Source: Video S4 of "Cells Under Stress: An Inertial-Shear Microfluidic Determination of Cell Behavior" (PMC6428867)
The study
The authors send single suspended cells through a cross-shaped PDMS channel in which opposing flows meet, and film how cell shape responds to fluid forces in shear-dominant and inertia-dominant flow. They compare HL60 leukemia cells, SW480 colorectal cancer cells and SW480 treated with latrunculin A.

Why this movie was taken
It is an example of untreated SW480 cells in the shear-dominant regime: flow rate 20 µL/min, medium of PBS with 0.5% methylcellulose, viscosity 33 cP. High-speed brightfield imaging, no fluorescent marker, single panel. The dark and bright lines are the channel walls; channels are 35 µm wide and 25 µm high at the junction, with the stagnation point in the extensional flow there. Frame rate for this movie is not stated (7500 fps or more in the methods); no clock or scale bar is visible.

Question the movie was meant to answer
What happens to the shape and motion of SW480 cells as they pass through the junction under these flow conditions?

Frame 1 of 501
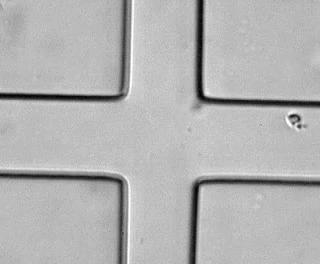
The system is a suspended SW480 colorectal cancer cell that must resist fluid forces without a substrate to grip. In suspended cells generally, the actin cortex beneath the membrane supplies much of the resistance to fast deformation, with the nucleus, the viscous cytoplasm and intermediate filaments also contributing. Two opposing streams meet at the cross and leave through the perpendicular arms, so a cell nearing the stagnation point is compressed along the inflow axis and stretched along the outflow axis. In the thick methylcellulose medium, viscous stress should dominate over inertia. Transit is far too short for new gene expression or much cytoskeletal remodelling, so the shape change should mostly report the mechanics the cell already has.

At this moment the junction holds no cell, and nothing is yet being stretched there. One compact body with smaller granules attached lies in a side arm, close to the wall. Judged against the 35 µm channel, its main part is only about 7–8 µm across, small for an SW480 cell, so it is probably a cell fragment, a dying cell or debris rather than an intact cell. A single frame cannot show whether it is flowing or stuck to a channel surface, nor which arms carry the inflow.

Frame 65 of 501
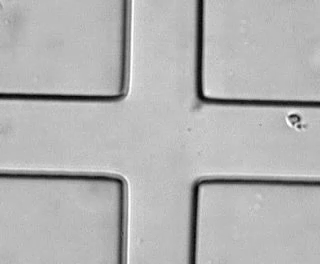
An intact SW480 cell has now crossed the junction and been stretched by the extensional flow. It enters from the side arm opposite the stationary body at about 9 µm per frame, slows to about 0.3 µm per frame near the stagnation point and then accelerates out through one perpendicular arm, so the side arms carry the inflow. It arrives almost round, about 13 µm across. Its length along the outflow then grows to about 15 µm and its width falls to about 11.5 µm, with projected area constant to within a few per cent. That suggests redistribution of existing volume, with the actin cortex and nucleus probably limiting the strain. Inside the outlet it may shorten by a few tenths of a micrometre, close to the measurement limit, so recovery is hardly begun when the cell leaves view.

Two small particles, probably debris, follow the same inlet. Their spacing closes from about 9 to 4 µm as they turn the corner and reopens to about 9 µm along the outflow, so these unattached bodies trace the compression and stretching. The junction is now empty. The body in the other side arm has not moved despite this flow, so it is probably stuck to a channel surface.

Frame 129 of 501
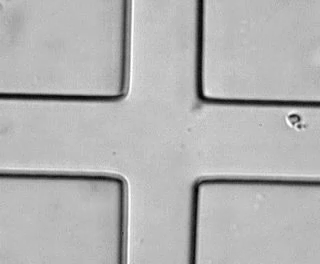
No SW480 cell is deformed in this interval; the junction stays empty of cells, so there is no new evidence on stretching or recovery. The gap probably reflects a dilute suspension that delivers cells unevenly.

The body in the side arm keeps its position, outline and attached granules, which strengthens the reading that it adheres to a channel surface. Flow near a wall is slower, so its unchanged shape says little about its stiffness compared with the cell that crossed the stagnation point.

At the end, a speck of about 1–2 µm comes in along the arm that delivered the earlier cell, so it is probably debris carried by the medium. It travels at about 7 µm per frame, 6–7 µm off the channel midline, slower than the first cell did near the midline, as expected in channel flow. The medium is therefore still moving although no cell is in view. The faint specks within the junction hold their positions, so they are probably on a channel surface or in the optics and do not trace the flow.

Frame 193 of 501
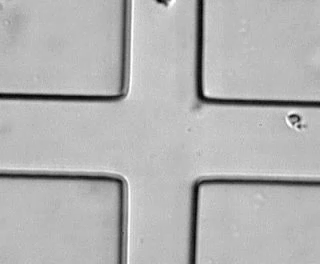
A second, larger SW480 cell has been stretched at the stagnation point and swept out. It enters at about 9 µm per frame through the arm holding the adhered body, opposite the first cell's inlet, so inflow comes from both sides. It is about 15–16 µm across on arrival, with corners and small knobs on its surface. While it moves slowly, it lengthens to about 18 µm along the outflow, knobs included, and narrows to about 13 µm, with projected area changing by only a few per cent. It then accelerates, and only its trailing end remains in the outlet.

The end facing away from the exit becomes pointed while the cell is still near the stagnation point, so the cell does not deform as a smooth ellipsoid. The point grows where a corner already stood, so an existing irregularity was probably drawn out. The knobs persist during stretching; they could be blebs or attached debris, and brightfield cannot separate these. Inside the outlet the outline shortens by about 1 µm, but part of that is the leading knobs folding against the body, so it is weak evidence of recovery.

The body in the side arm stays put as the cell brushes past. The earlier speck left through the outlet opposite this cell's.

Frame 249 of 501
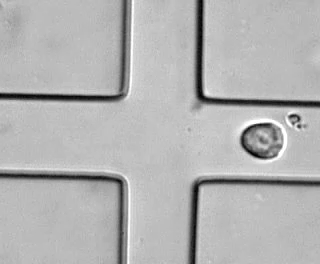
A third SW480 cell is stretched into a mild teardrop and leaves through the outlet opposite the one the second cell took, and a fourth, larger cell is now approaching. The third cell arrives nearly round, about 15–16 µm across, through the arm holding the adhered body. By the outlet it is about 18 µm along the outflow and 14 µm across, with little change in projected area. Its trailing end narrows to a point while its leading end stays rounded. It was smooth on arrival, so unlike the second cell its point cannot be traced to an existing corner, which favours an effect of the flow. It travelled about 1.5 µm nearer its own outlet's side than the second cell did in the same arm, so a small offset from the stagnation line probably decides the exit.

The fourth cell is already deformed upstream, roughly 20 by 17 µm, with a tapered front and blunter rear. In other channel flows, shear pulls soft cells into such bullet shapes (PMC6346011); this cell nearly fills the 25 µm depth, which should strengthen the effect. Natural irregularity is also possible. The adhered body stays put as both cells come close, further evidence of firm attachment.

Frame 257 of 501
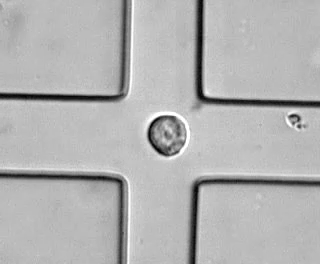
The fourth SW480 cell is being reshaped as it reaches the stagnation point: compression along the inflow and stretching along the outflow reverse the elongation it carried from upstream. It starts about 20 µm long along the inflow and 17 µm wide, passes through a nearly round outline as it brakes, and is now about 18 µm along the inflow and 19–20 µm along the outflow. Its advance drops from about 9 to under 2 µm per frame. The granular patch at its rear keeps its orientation, so the cell is deforming, not turning.

The tapered front largely rounds off, which supports flow-induced bullet shaping over a fixed irregularity, although the outline remains uneven. Projected area changes little, consistent with volume redistribution. At 7500 fps or faster, this takes about 1 ms or less, so the existing cortex, cytoplasm and nucleus probably yield viscoelastically, without organised actin remodelling. The cell has not yet committed to an outlet.

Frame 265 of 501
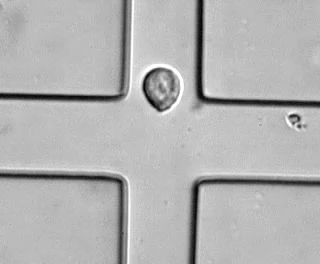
The fourth SW480 cell commits to one outlet and is drawn into a teardrop by the extensional flow. It first creeps at about 1 µm per frame near the stagnation point while finishing a small drift along its inflow direction. It then accelerates to about 6–7 µm per frame, as expected where outflow speed grows with distance from that point.

The cell lengthens modestly along the outflow, from about 19–20 to 21 µm, and narrows by under 1 µm. Most of this change comes early, and length barely grows during the fastest motion, so cortical tension and the bulky nucleus probably limit further strain.

The main change is the trailing end, which sharpens while the leading end stays broad. The second and third cells also became pointed there, and the third left by the opposite outlet, which favours a flow effect over a chance irregularity. Uneven stress along the cell is one candidate, but a softer cortex locally could contribute. The internal granules keep their arrangement and turn by only about 10°, so the cell stretches without tumbling. The teardrop has not relaxed yet.

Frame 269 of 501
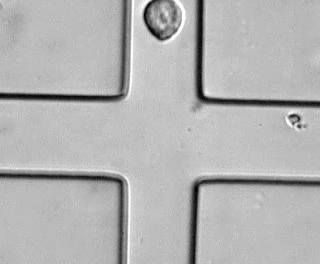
The fourth SW480 cell leaves the strong extensional flow and is carried down the outlet, keeping most of its teardrop shape. Its speed rises from about 8 to 9 µm per frame and then levels off, matching inside the arm the roughly 9 µm per frame at which it arrived. Flow between parallel walls should no longer accelerate along the arm, so the pull that stretched the cell fades here.

The cell stays about 21 µm long and 18 µm wide while its full outline is visible. The trailing point becomes slightly blunter and its flanks fuller, a hint of recovery close to the measurement limit. Channel flow favours a tapered front and blunt rear, so the remaining pointed rear is probably left over from the junction. The cortex and cytoplasm therefore seem to relax slowly relative to this transit. The blunting could be elastic recoil or reshaping by channel flow; the cell is leaving view too early to tell.

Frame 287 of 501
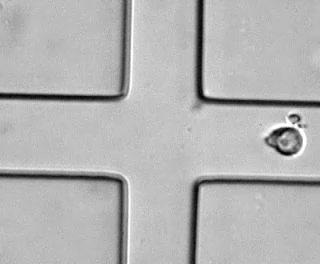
The fourth SW480 cell has left through the outlet, so how far its teardrop relaxed remains unseen. The junction stays empty until a fifth cell rushes in along the arm holding the adhered body. The new cell's front covers at least about 26 µm within three frames, or roughly 9 µm per frame or more, so it is being carried by the fast central flow.

This cell is already asymmetric before the extensional flow acts on it. A nearly round main body about 14 µm across carries a narrow tip toward the junction, making it about 17–18 µm long. Channel flow can taper a soft cell's front, but the neck-like step suggests a bleb, where membrane bulges off the actin cortex, or an attached fragment. Brightfield cannot distinguish these.

The cell passes so close to the adhered body that their outlines meet; whether they touch is unclear. That body remains in place, though its lower edge is partly hidden.

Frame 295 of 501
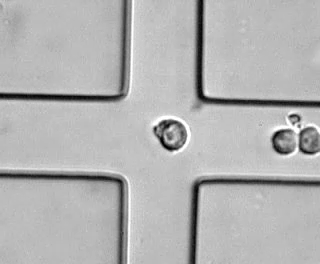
The fifth SW480 cell brakes as it meets the opposing stream, and the extensional flow starts to shorten it along the inflow and widen it along the outflow. Its speed falls from about 9 to 2 µm per frame while its length drops from about 18 to 16 µm and its width grows from about 14 to 15 µm. Its front knob shortens and swings toward one outlet, in the direction the cell has begun to drift. Stretching flow turns elongated parts toward the outflow axis, so this could be local reorientation or slight whole-cell rotation. The knob persists as a distinct bump, which favours a bleb or attached fragment over simple flow tapering.

Behind it, two cells of about 11–13 µm enter at about 9 µm per frame, with flattened facing sides. They may be an adherent doublet or recently divided daughters, or merely close neighbours. Delivery is therefore not always single. The adhered body remains unchanged once uncovered, so the fifth cell did not dislodge it.

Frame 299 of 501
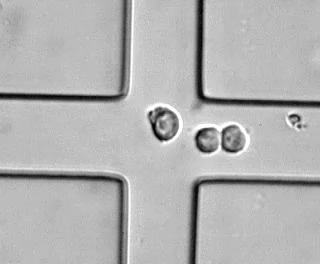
The fifth SW480 cell is yielding to the extensional flow as it drifts toward one outlet. It is now carried about 1.5–2 µm per frame, lengthening along the outflow from roughly 15 to 17 µm and narrowing along the inflow by about 1.5 µm. Its frontal knob lies closer against the main body and points more toward the outlet, while the pale internal region keeps roughly the same place. That favours realignment of the compliant knob over tumbling of the whole cell, though a slight rotation remains possible. The knob still does not merge with the body.

The pair behind holds its spacing, flattened facing sides and total length of about 26 µm while moving at about 9 µm per frame, with only a hint of braking. This fits an adherent doublet, but neighbours sharing the same flow could also keep pace. Compression near the stagnation point would hold even loose neighbours together; only a pull along their shared axis would test the contact. The adhered body stays in place as the pair passes.

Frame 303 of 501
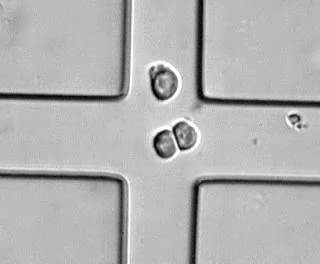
The two paired cells are being pressed together as they brake near the stagnation point, and they start turning toward the outflow axis as a unit. Their advance falls from about 7–8 to 3 µm per frame. Their centres close by about 1.5–2 µm as each cell flattens against its partner and broadens sideways. Their shared axis tilts by about 20–25°, with the trailing cell swinging toward the outlet taken by the fifth cell. The seam tilts too, which fits an adherent doublet. However, compression would hold even unattached neighbours together, so the contact has not yet been tested.

The fifth cell accelerates from about 3 to 7 µm per frame into its outlet, lengthening by at most about 1 µm. Its knob leads and stays distinct, again favouring a bleb or attached fragment. It came very close to the doublet but then separated freely, so no lasting adhesion formed.

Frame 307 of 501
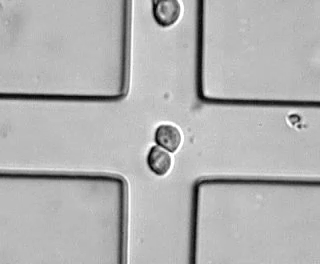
The two joined SW480 cells turn as one unit until their shared axis nearly lines up with the outflow, so stretching now pulls across their contact. The axis rotates by about 45°, fastest at first and slower near the outflow direction, as expected for an elongated body in extensional flow. Inward drift drops from about 2.5 to under 1 µm per frame while outward drift rises from under 1 to about 2, toward the outlet opposite the fifth cell's.

The real test of the contact has begun. The pair lengthens from about 22 to 25 µm and each cell narrows, while the centres part by only about 1 µm. The seam turns with the cells and shortens by roughly 1 µm, but holds. This supports adhesion, although viscous medium trapped between unattached cells could also delay separation. A small speck beside the trailing cell departs through the other outlet, so opposing outflows pull close by.

The fifth cell leaves at a steady 9 µm per frame, knob still distinct.

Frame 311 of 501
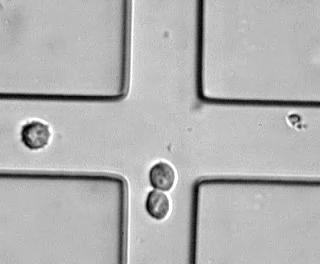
The joined SW480 cells are pulled into the outlet as a dumbbell, and their contact gives way partly without breaking. The pair accelerates from about 2–3 to 7–8 µm per frame and lengthens from roughly 25 to 28 µm while its axis completes another 10° or so of alignment. Its centres part by about 2 µm. Each cell stretches little; the leading cell stays a similar length and the trailing cell loses its flattened, cornered face. The waist between them narrows from roughly 8 to 5–6 µm, so the added length comes mainly from the contact peeling or rounding up. Cortical tension probably helps round the facing ends as compression is relieved. A surviving attachment strengthens the case for adhesion, through junctions or incomplete division, but slow drainage of viscous medium could still delay separation.

An eighth cell, about 13–14 µm across, arrives at about 9 µm per frame through the first cell's inlet. Its nearly round outline bears small bumps, possibly blebs, before the extensional flow acts on it.

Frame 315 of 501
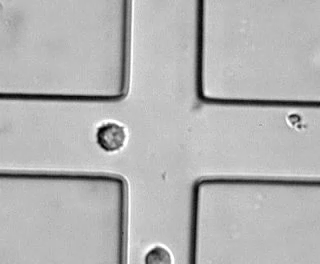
The joined SW480 cells leave through the outlet still connected, so their contact survives for as long as both can be seen. They speed up from about 9 to 10 µm per frame, with the gain shrinking as they move into the arm, where the stretching flow should fade. Their centres stay about 13 µm apart and a narrow waist persists, so peeling has stopped. That halt alone does not prove attachment, because fading stretch would stop loose cells separating too. The stronger evidence is that the outflow accelerated about fourfold while they crossed it, which would spread unattached points severalfold, yet their centres moved apart by only a few micrometres. This favours a real attachment, though medium trapped between them could resist briefly, and brightfield cannot distinguish junctions from incomplete division.

The eighth cell rides the inflow at a steady 9 µm per frame and is only now reaching the junction. It remains nearly round, 13–14 µm across, with its bumps and internal granules keeping their orientation, so it is neither stretched nor visibly spinning yet. Bumps all around the margin suggest small blebs or membrane folds more than attached debris. Folds could supply spare membrane during stretching, but that is a guess.

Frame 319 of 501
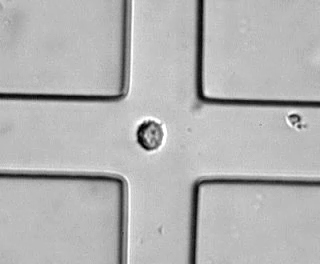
The eighth SW480 cell brakes near the stagnation point and resists most of the deformation in the fluid around it. Its advance drops from about 8 to 2.5 µm per frame, by roughly a third each frame, as expected if inflow speed falls with distance from that point. If the cell follows the local flow, a parcel of medium on this path would be squeezed to about one third of its length. The cell shortens by only about 0.5 µm along the inflow and lengthens by about 1 µm along the outflow, to roughly 13 by 15 µm. Its cortex, nucleus and viscous interior probably share this resistance.

Its surface bumps persist without visible smoothing, so membrane unfolding remains unproven. Internal granules keep their arrangement, indicating no clear rotation. A drift under 1 µm toward the fifth cell's outlet is too small to count as commitment.

The joined cells are gone; a speck, probably debris, follows them, accelerating from about 5 to 8 µm per frame.

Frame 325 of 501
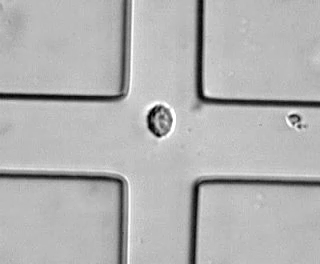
The eighth SW480 cell commits to the fifth cell's outlet and keeps yielding gradually to the extensional flow, which bears out its earlier slight drift. Its inflow motion fades from about 1.3 to 0.2 µm per frame, while its outflow speed grows from about 0.3 to 2 µm per frame, with most of that gain at the end. A small initial offset from the stagnation point is therefore amplified into a clear exit.

The cell lengthens from about 15 to 16 µm along the outflow and narrows from about 13 to 12–12.5 µm, with little change in projected area. A parcel of medium following the same path would be drawn out several-fold, so the cell's cortex and contents still carry most of the load. The slow, continuing stretch suggests viscoelastic creep, though changing stress could also produce it. Both ends taper slightly, without the marked teardrop of the fourth cell. The marginal bumps persist and the granules keep their arrangement, so the cell stretches without clear rotation.

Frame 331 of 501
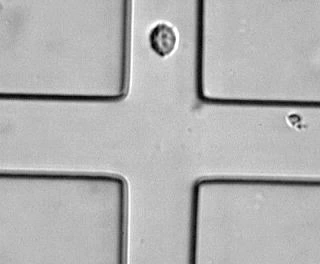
The eighth SW480 cell is swept into its outlet as a mild teardrop: its leading end stays rounded while its trailing end sharpens. The cell accelerates from about 3 to 9 µm per frame, and the acceleration fades inside the arm, where stretching along the channel should fade too.

It stays close to 16 µm long and 12–12.5 µm wide through the exit, so faster motion brings little extra strain. Any shortening by the end is only a few tenths of a micrometre, too small to count as recovery. Its pointed rear persists, so full relaxation probably takes longer than this transit.

The trailing point now recurs in a fourth cell, after the second, third and fourth to arrive, and in both outlets, which further favours a flow effect. Probably the front enters the weaker stretching of the arm while the rear is still being pulled in the junction. A surface bump at the tip may sharpen it. The internal granules keep their arrangement, so the cell is not tumbling.

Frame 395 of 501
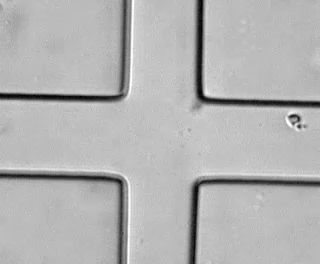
The flow keeps running through the junction, but no SW480 cell is deformed in this interval. The eighth cell has left through its outlet, so how far its teardrop relaxed remains unseen. The gap fits uneven delivery from a dilute suspension.

One particle of about 3 µm, too small for an intact SW480 cell, comes in along the inlet used by the first and eighth cells and leaves through the eighth cell's outlet. It enters at about 9 µm per frame, slows only to about 3 µm per frame near the stagnation point and accelerates again to about 9. It travels about 2.5 µm off the inlet midline, toward the side of the outlet it takes. Bodies nearer the stagnation line linger longer, so this offset probably explains its quick passage. It is probably debris or a cell fragment. Its long axis lies along the inflow at first and along the outflow later; both stretching and simple reorientation could do this.

The adhered body keeps its position and outline, as before.

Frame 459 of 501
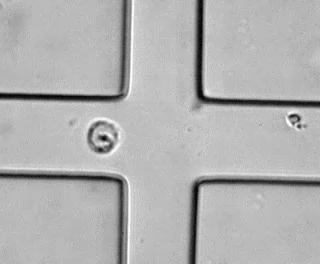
A ninth SW480 cell is being carried toward the stagnation point through the inlet used by the first and eighth cells, after a long stretch with no cells to deform. It moves at a steady 8–9 µm per frame, matching earlier arrivals, so the flow has not changed during the gap.

Just short of the junction and close to the midline, the cell is nearly round, about 14 µm along the flow and 15 µm across. It held that shape all along the visible inlet, so the slight flattening is probably natural and not early compression. It lacks the fourth cell's bullet shape, probably because a smaller cell is less confined and feels weaker velocity differences across its body. Its dark, off-centre inclusion and curved pale region could be a vacuole, granules or part of the nucleus; brightfield cannot say, but they offer a marker for rotation.

A small trailing particle, about 7 µm off the midline, is probably debris. The adhered body is unchanged.

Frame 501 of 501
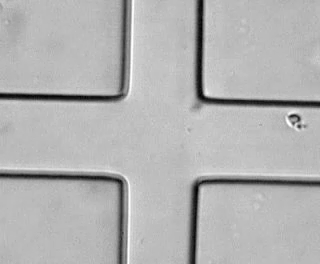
The ninth SW480 cell is stretched modestly by the extensional flow and swept out, leaving the junction empty to the end. It lengthens along the outflow from about 15 to 17 µm and narrows by 0.5–1 µm, again with little change in projected area. Its dark inclusion and pale region keep their orientation to within about 10°, so the cell deforms without clear rotation.

The cell's rear narrows only briefly at the outlet mouth, and it is a smooth oval just inside the arm, unlike the similarly sized third cell that took the same outlet. It also shortens there by about 0.5 µm, a hint of early recovery. A lasting pointed rear is therefore not a universal response to this flow; local cortex or surface features probably contribute. The trailing particle, 6–7 µm off the midline, passes the slowed cell and leaves by the opposite outlet, which supports inlet offset deciding the exit.

Across the movie, isolated cells elongate by only a few micrometres while tumbling little. Full recovery is never seen, and actin's share of the resistance cannot be separated without the latrunculin comparison.

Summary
Suspended SW480 cells are carried by two opposing streams to a stagnation point, compressed along the inflow and stretched along the outflow. Their cortex, nucleus and viscous interior probably share the resistance. At the stated 20 µL/min through a 35 by 25 µm channel, arrival at about 9 µm per frame would imply roughly 35,000–85,000 frames per second, so the whole movie probably lasts about 6–15 ms. The response should therefore mostly report existing mechanics.

Nine cells pass, unevenly spaced: the first at frames 2–33, the second at 163–193, the third at 227–246, the fourth at 245–271, the fifth at 285–308, an attached pair (sixth and seventh) at 293–315, the eighth at 309–333, and the ninth at 453–477. Cells arrive from both sides at about 9 µm per frame, brake to roughly 0.3–3 µm near the stagnation point, then accelerate out. The fourth cell reverses its upstream elongation and becomes a teardrop; the third and eighth form milder ones; the ninth stays oval. The pair turns onto the outflow axis and leaves still connected. A small adhered body in one inlet never moves. The junction ends empty.

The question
The movie answers the question partly. It shows the motion clearly: cells brake, drift toward one outlet and are swept out without tumbling, though the fourth turns by roughly 15–20° (frames 249–269). Isolated cells arriving nearly round typically lengthen by 2–3 µm along the outflow and narrow by 1–2 µm, with almost constant projected area (first, 2–33; third, 227–246; ninth, 453–477). Several develop a pointed trailing end. Shape recovery is at most a few tenths of a micrometre to 1 µm in the outlet (second, fourth, ninth), because cells leave view too early.

Absolute rates are only estimates without the frame rate, and 0.5% methylcellulose may also stress cells elastically, as simulations of a related channel suggest (PMC11278870). In the companion movie, presumably the latrunculin A one and filmed in the same channel, cells reach length-to-width ratios of about 1.4–1.9 against 1.2–1.35 here, and some trail thin tethers, which are absent here. That fits this movie being the untreated one and actin resisting the stretch. However, cells there move about 12 µm per frame, so flow or frame rate may differ.

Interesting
1. The joined cells (frames 293–315) survive compression, rotation and pulling, while their waist narrows and then holds. Outflow speed rose about fourfold as they crossed, yet their centres parted only from about 10 to 13 µm. This could mean cadherin junctions or incomplete division. Untreated SW480 cultures show membrane E-cadherin only in occasional patches of cells (PMC7561197), so junctions are possible but not assured. I am fairly confident they are attached, but not how; trapped medium could also delay separation. Calcium chelation, E-cadherin blocking and midbody staining would separate these.

2. Pointed rears appear in the second, third, fourth and eighth cells but do not last in the ninth, although the ninth resembles the third in size and takes the same outlet. The second's point grows from a corner it already had, whereas the third arrived smooth. Locally soft cortex, surface bumps or differences in path could explain this. Confidence in the difference is moderate and in the cause low. Tracking paths while imaging labelled cortex and nucleus, with flow simulations, would test it.

3. The fifth cell's knob (285–308) reorients and stays distinct through stretching. It could be a bleb, whose membrane lies off the cortex, or an attached fragment. I lean toward neither. Membrane and F-actin labels, with blebbistatin to suppress blebbing, would distinguish them.

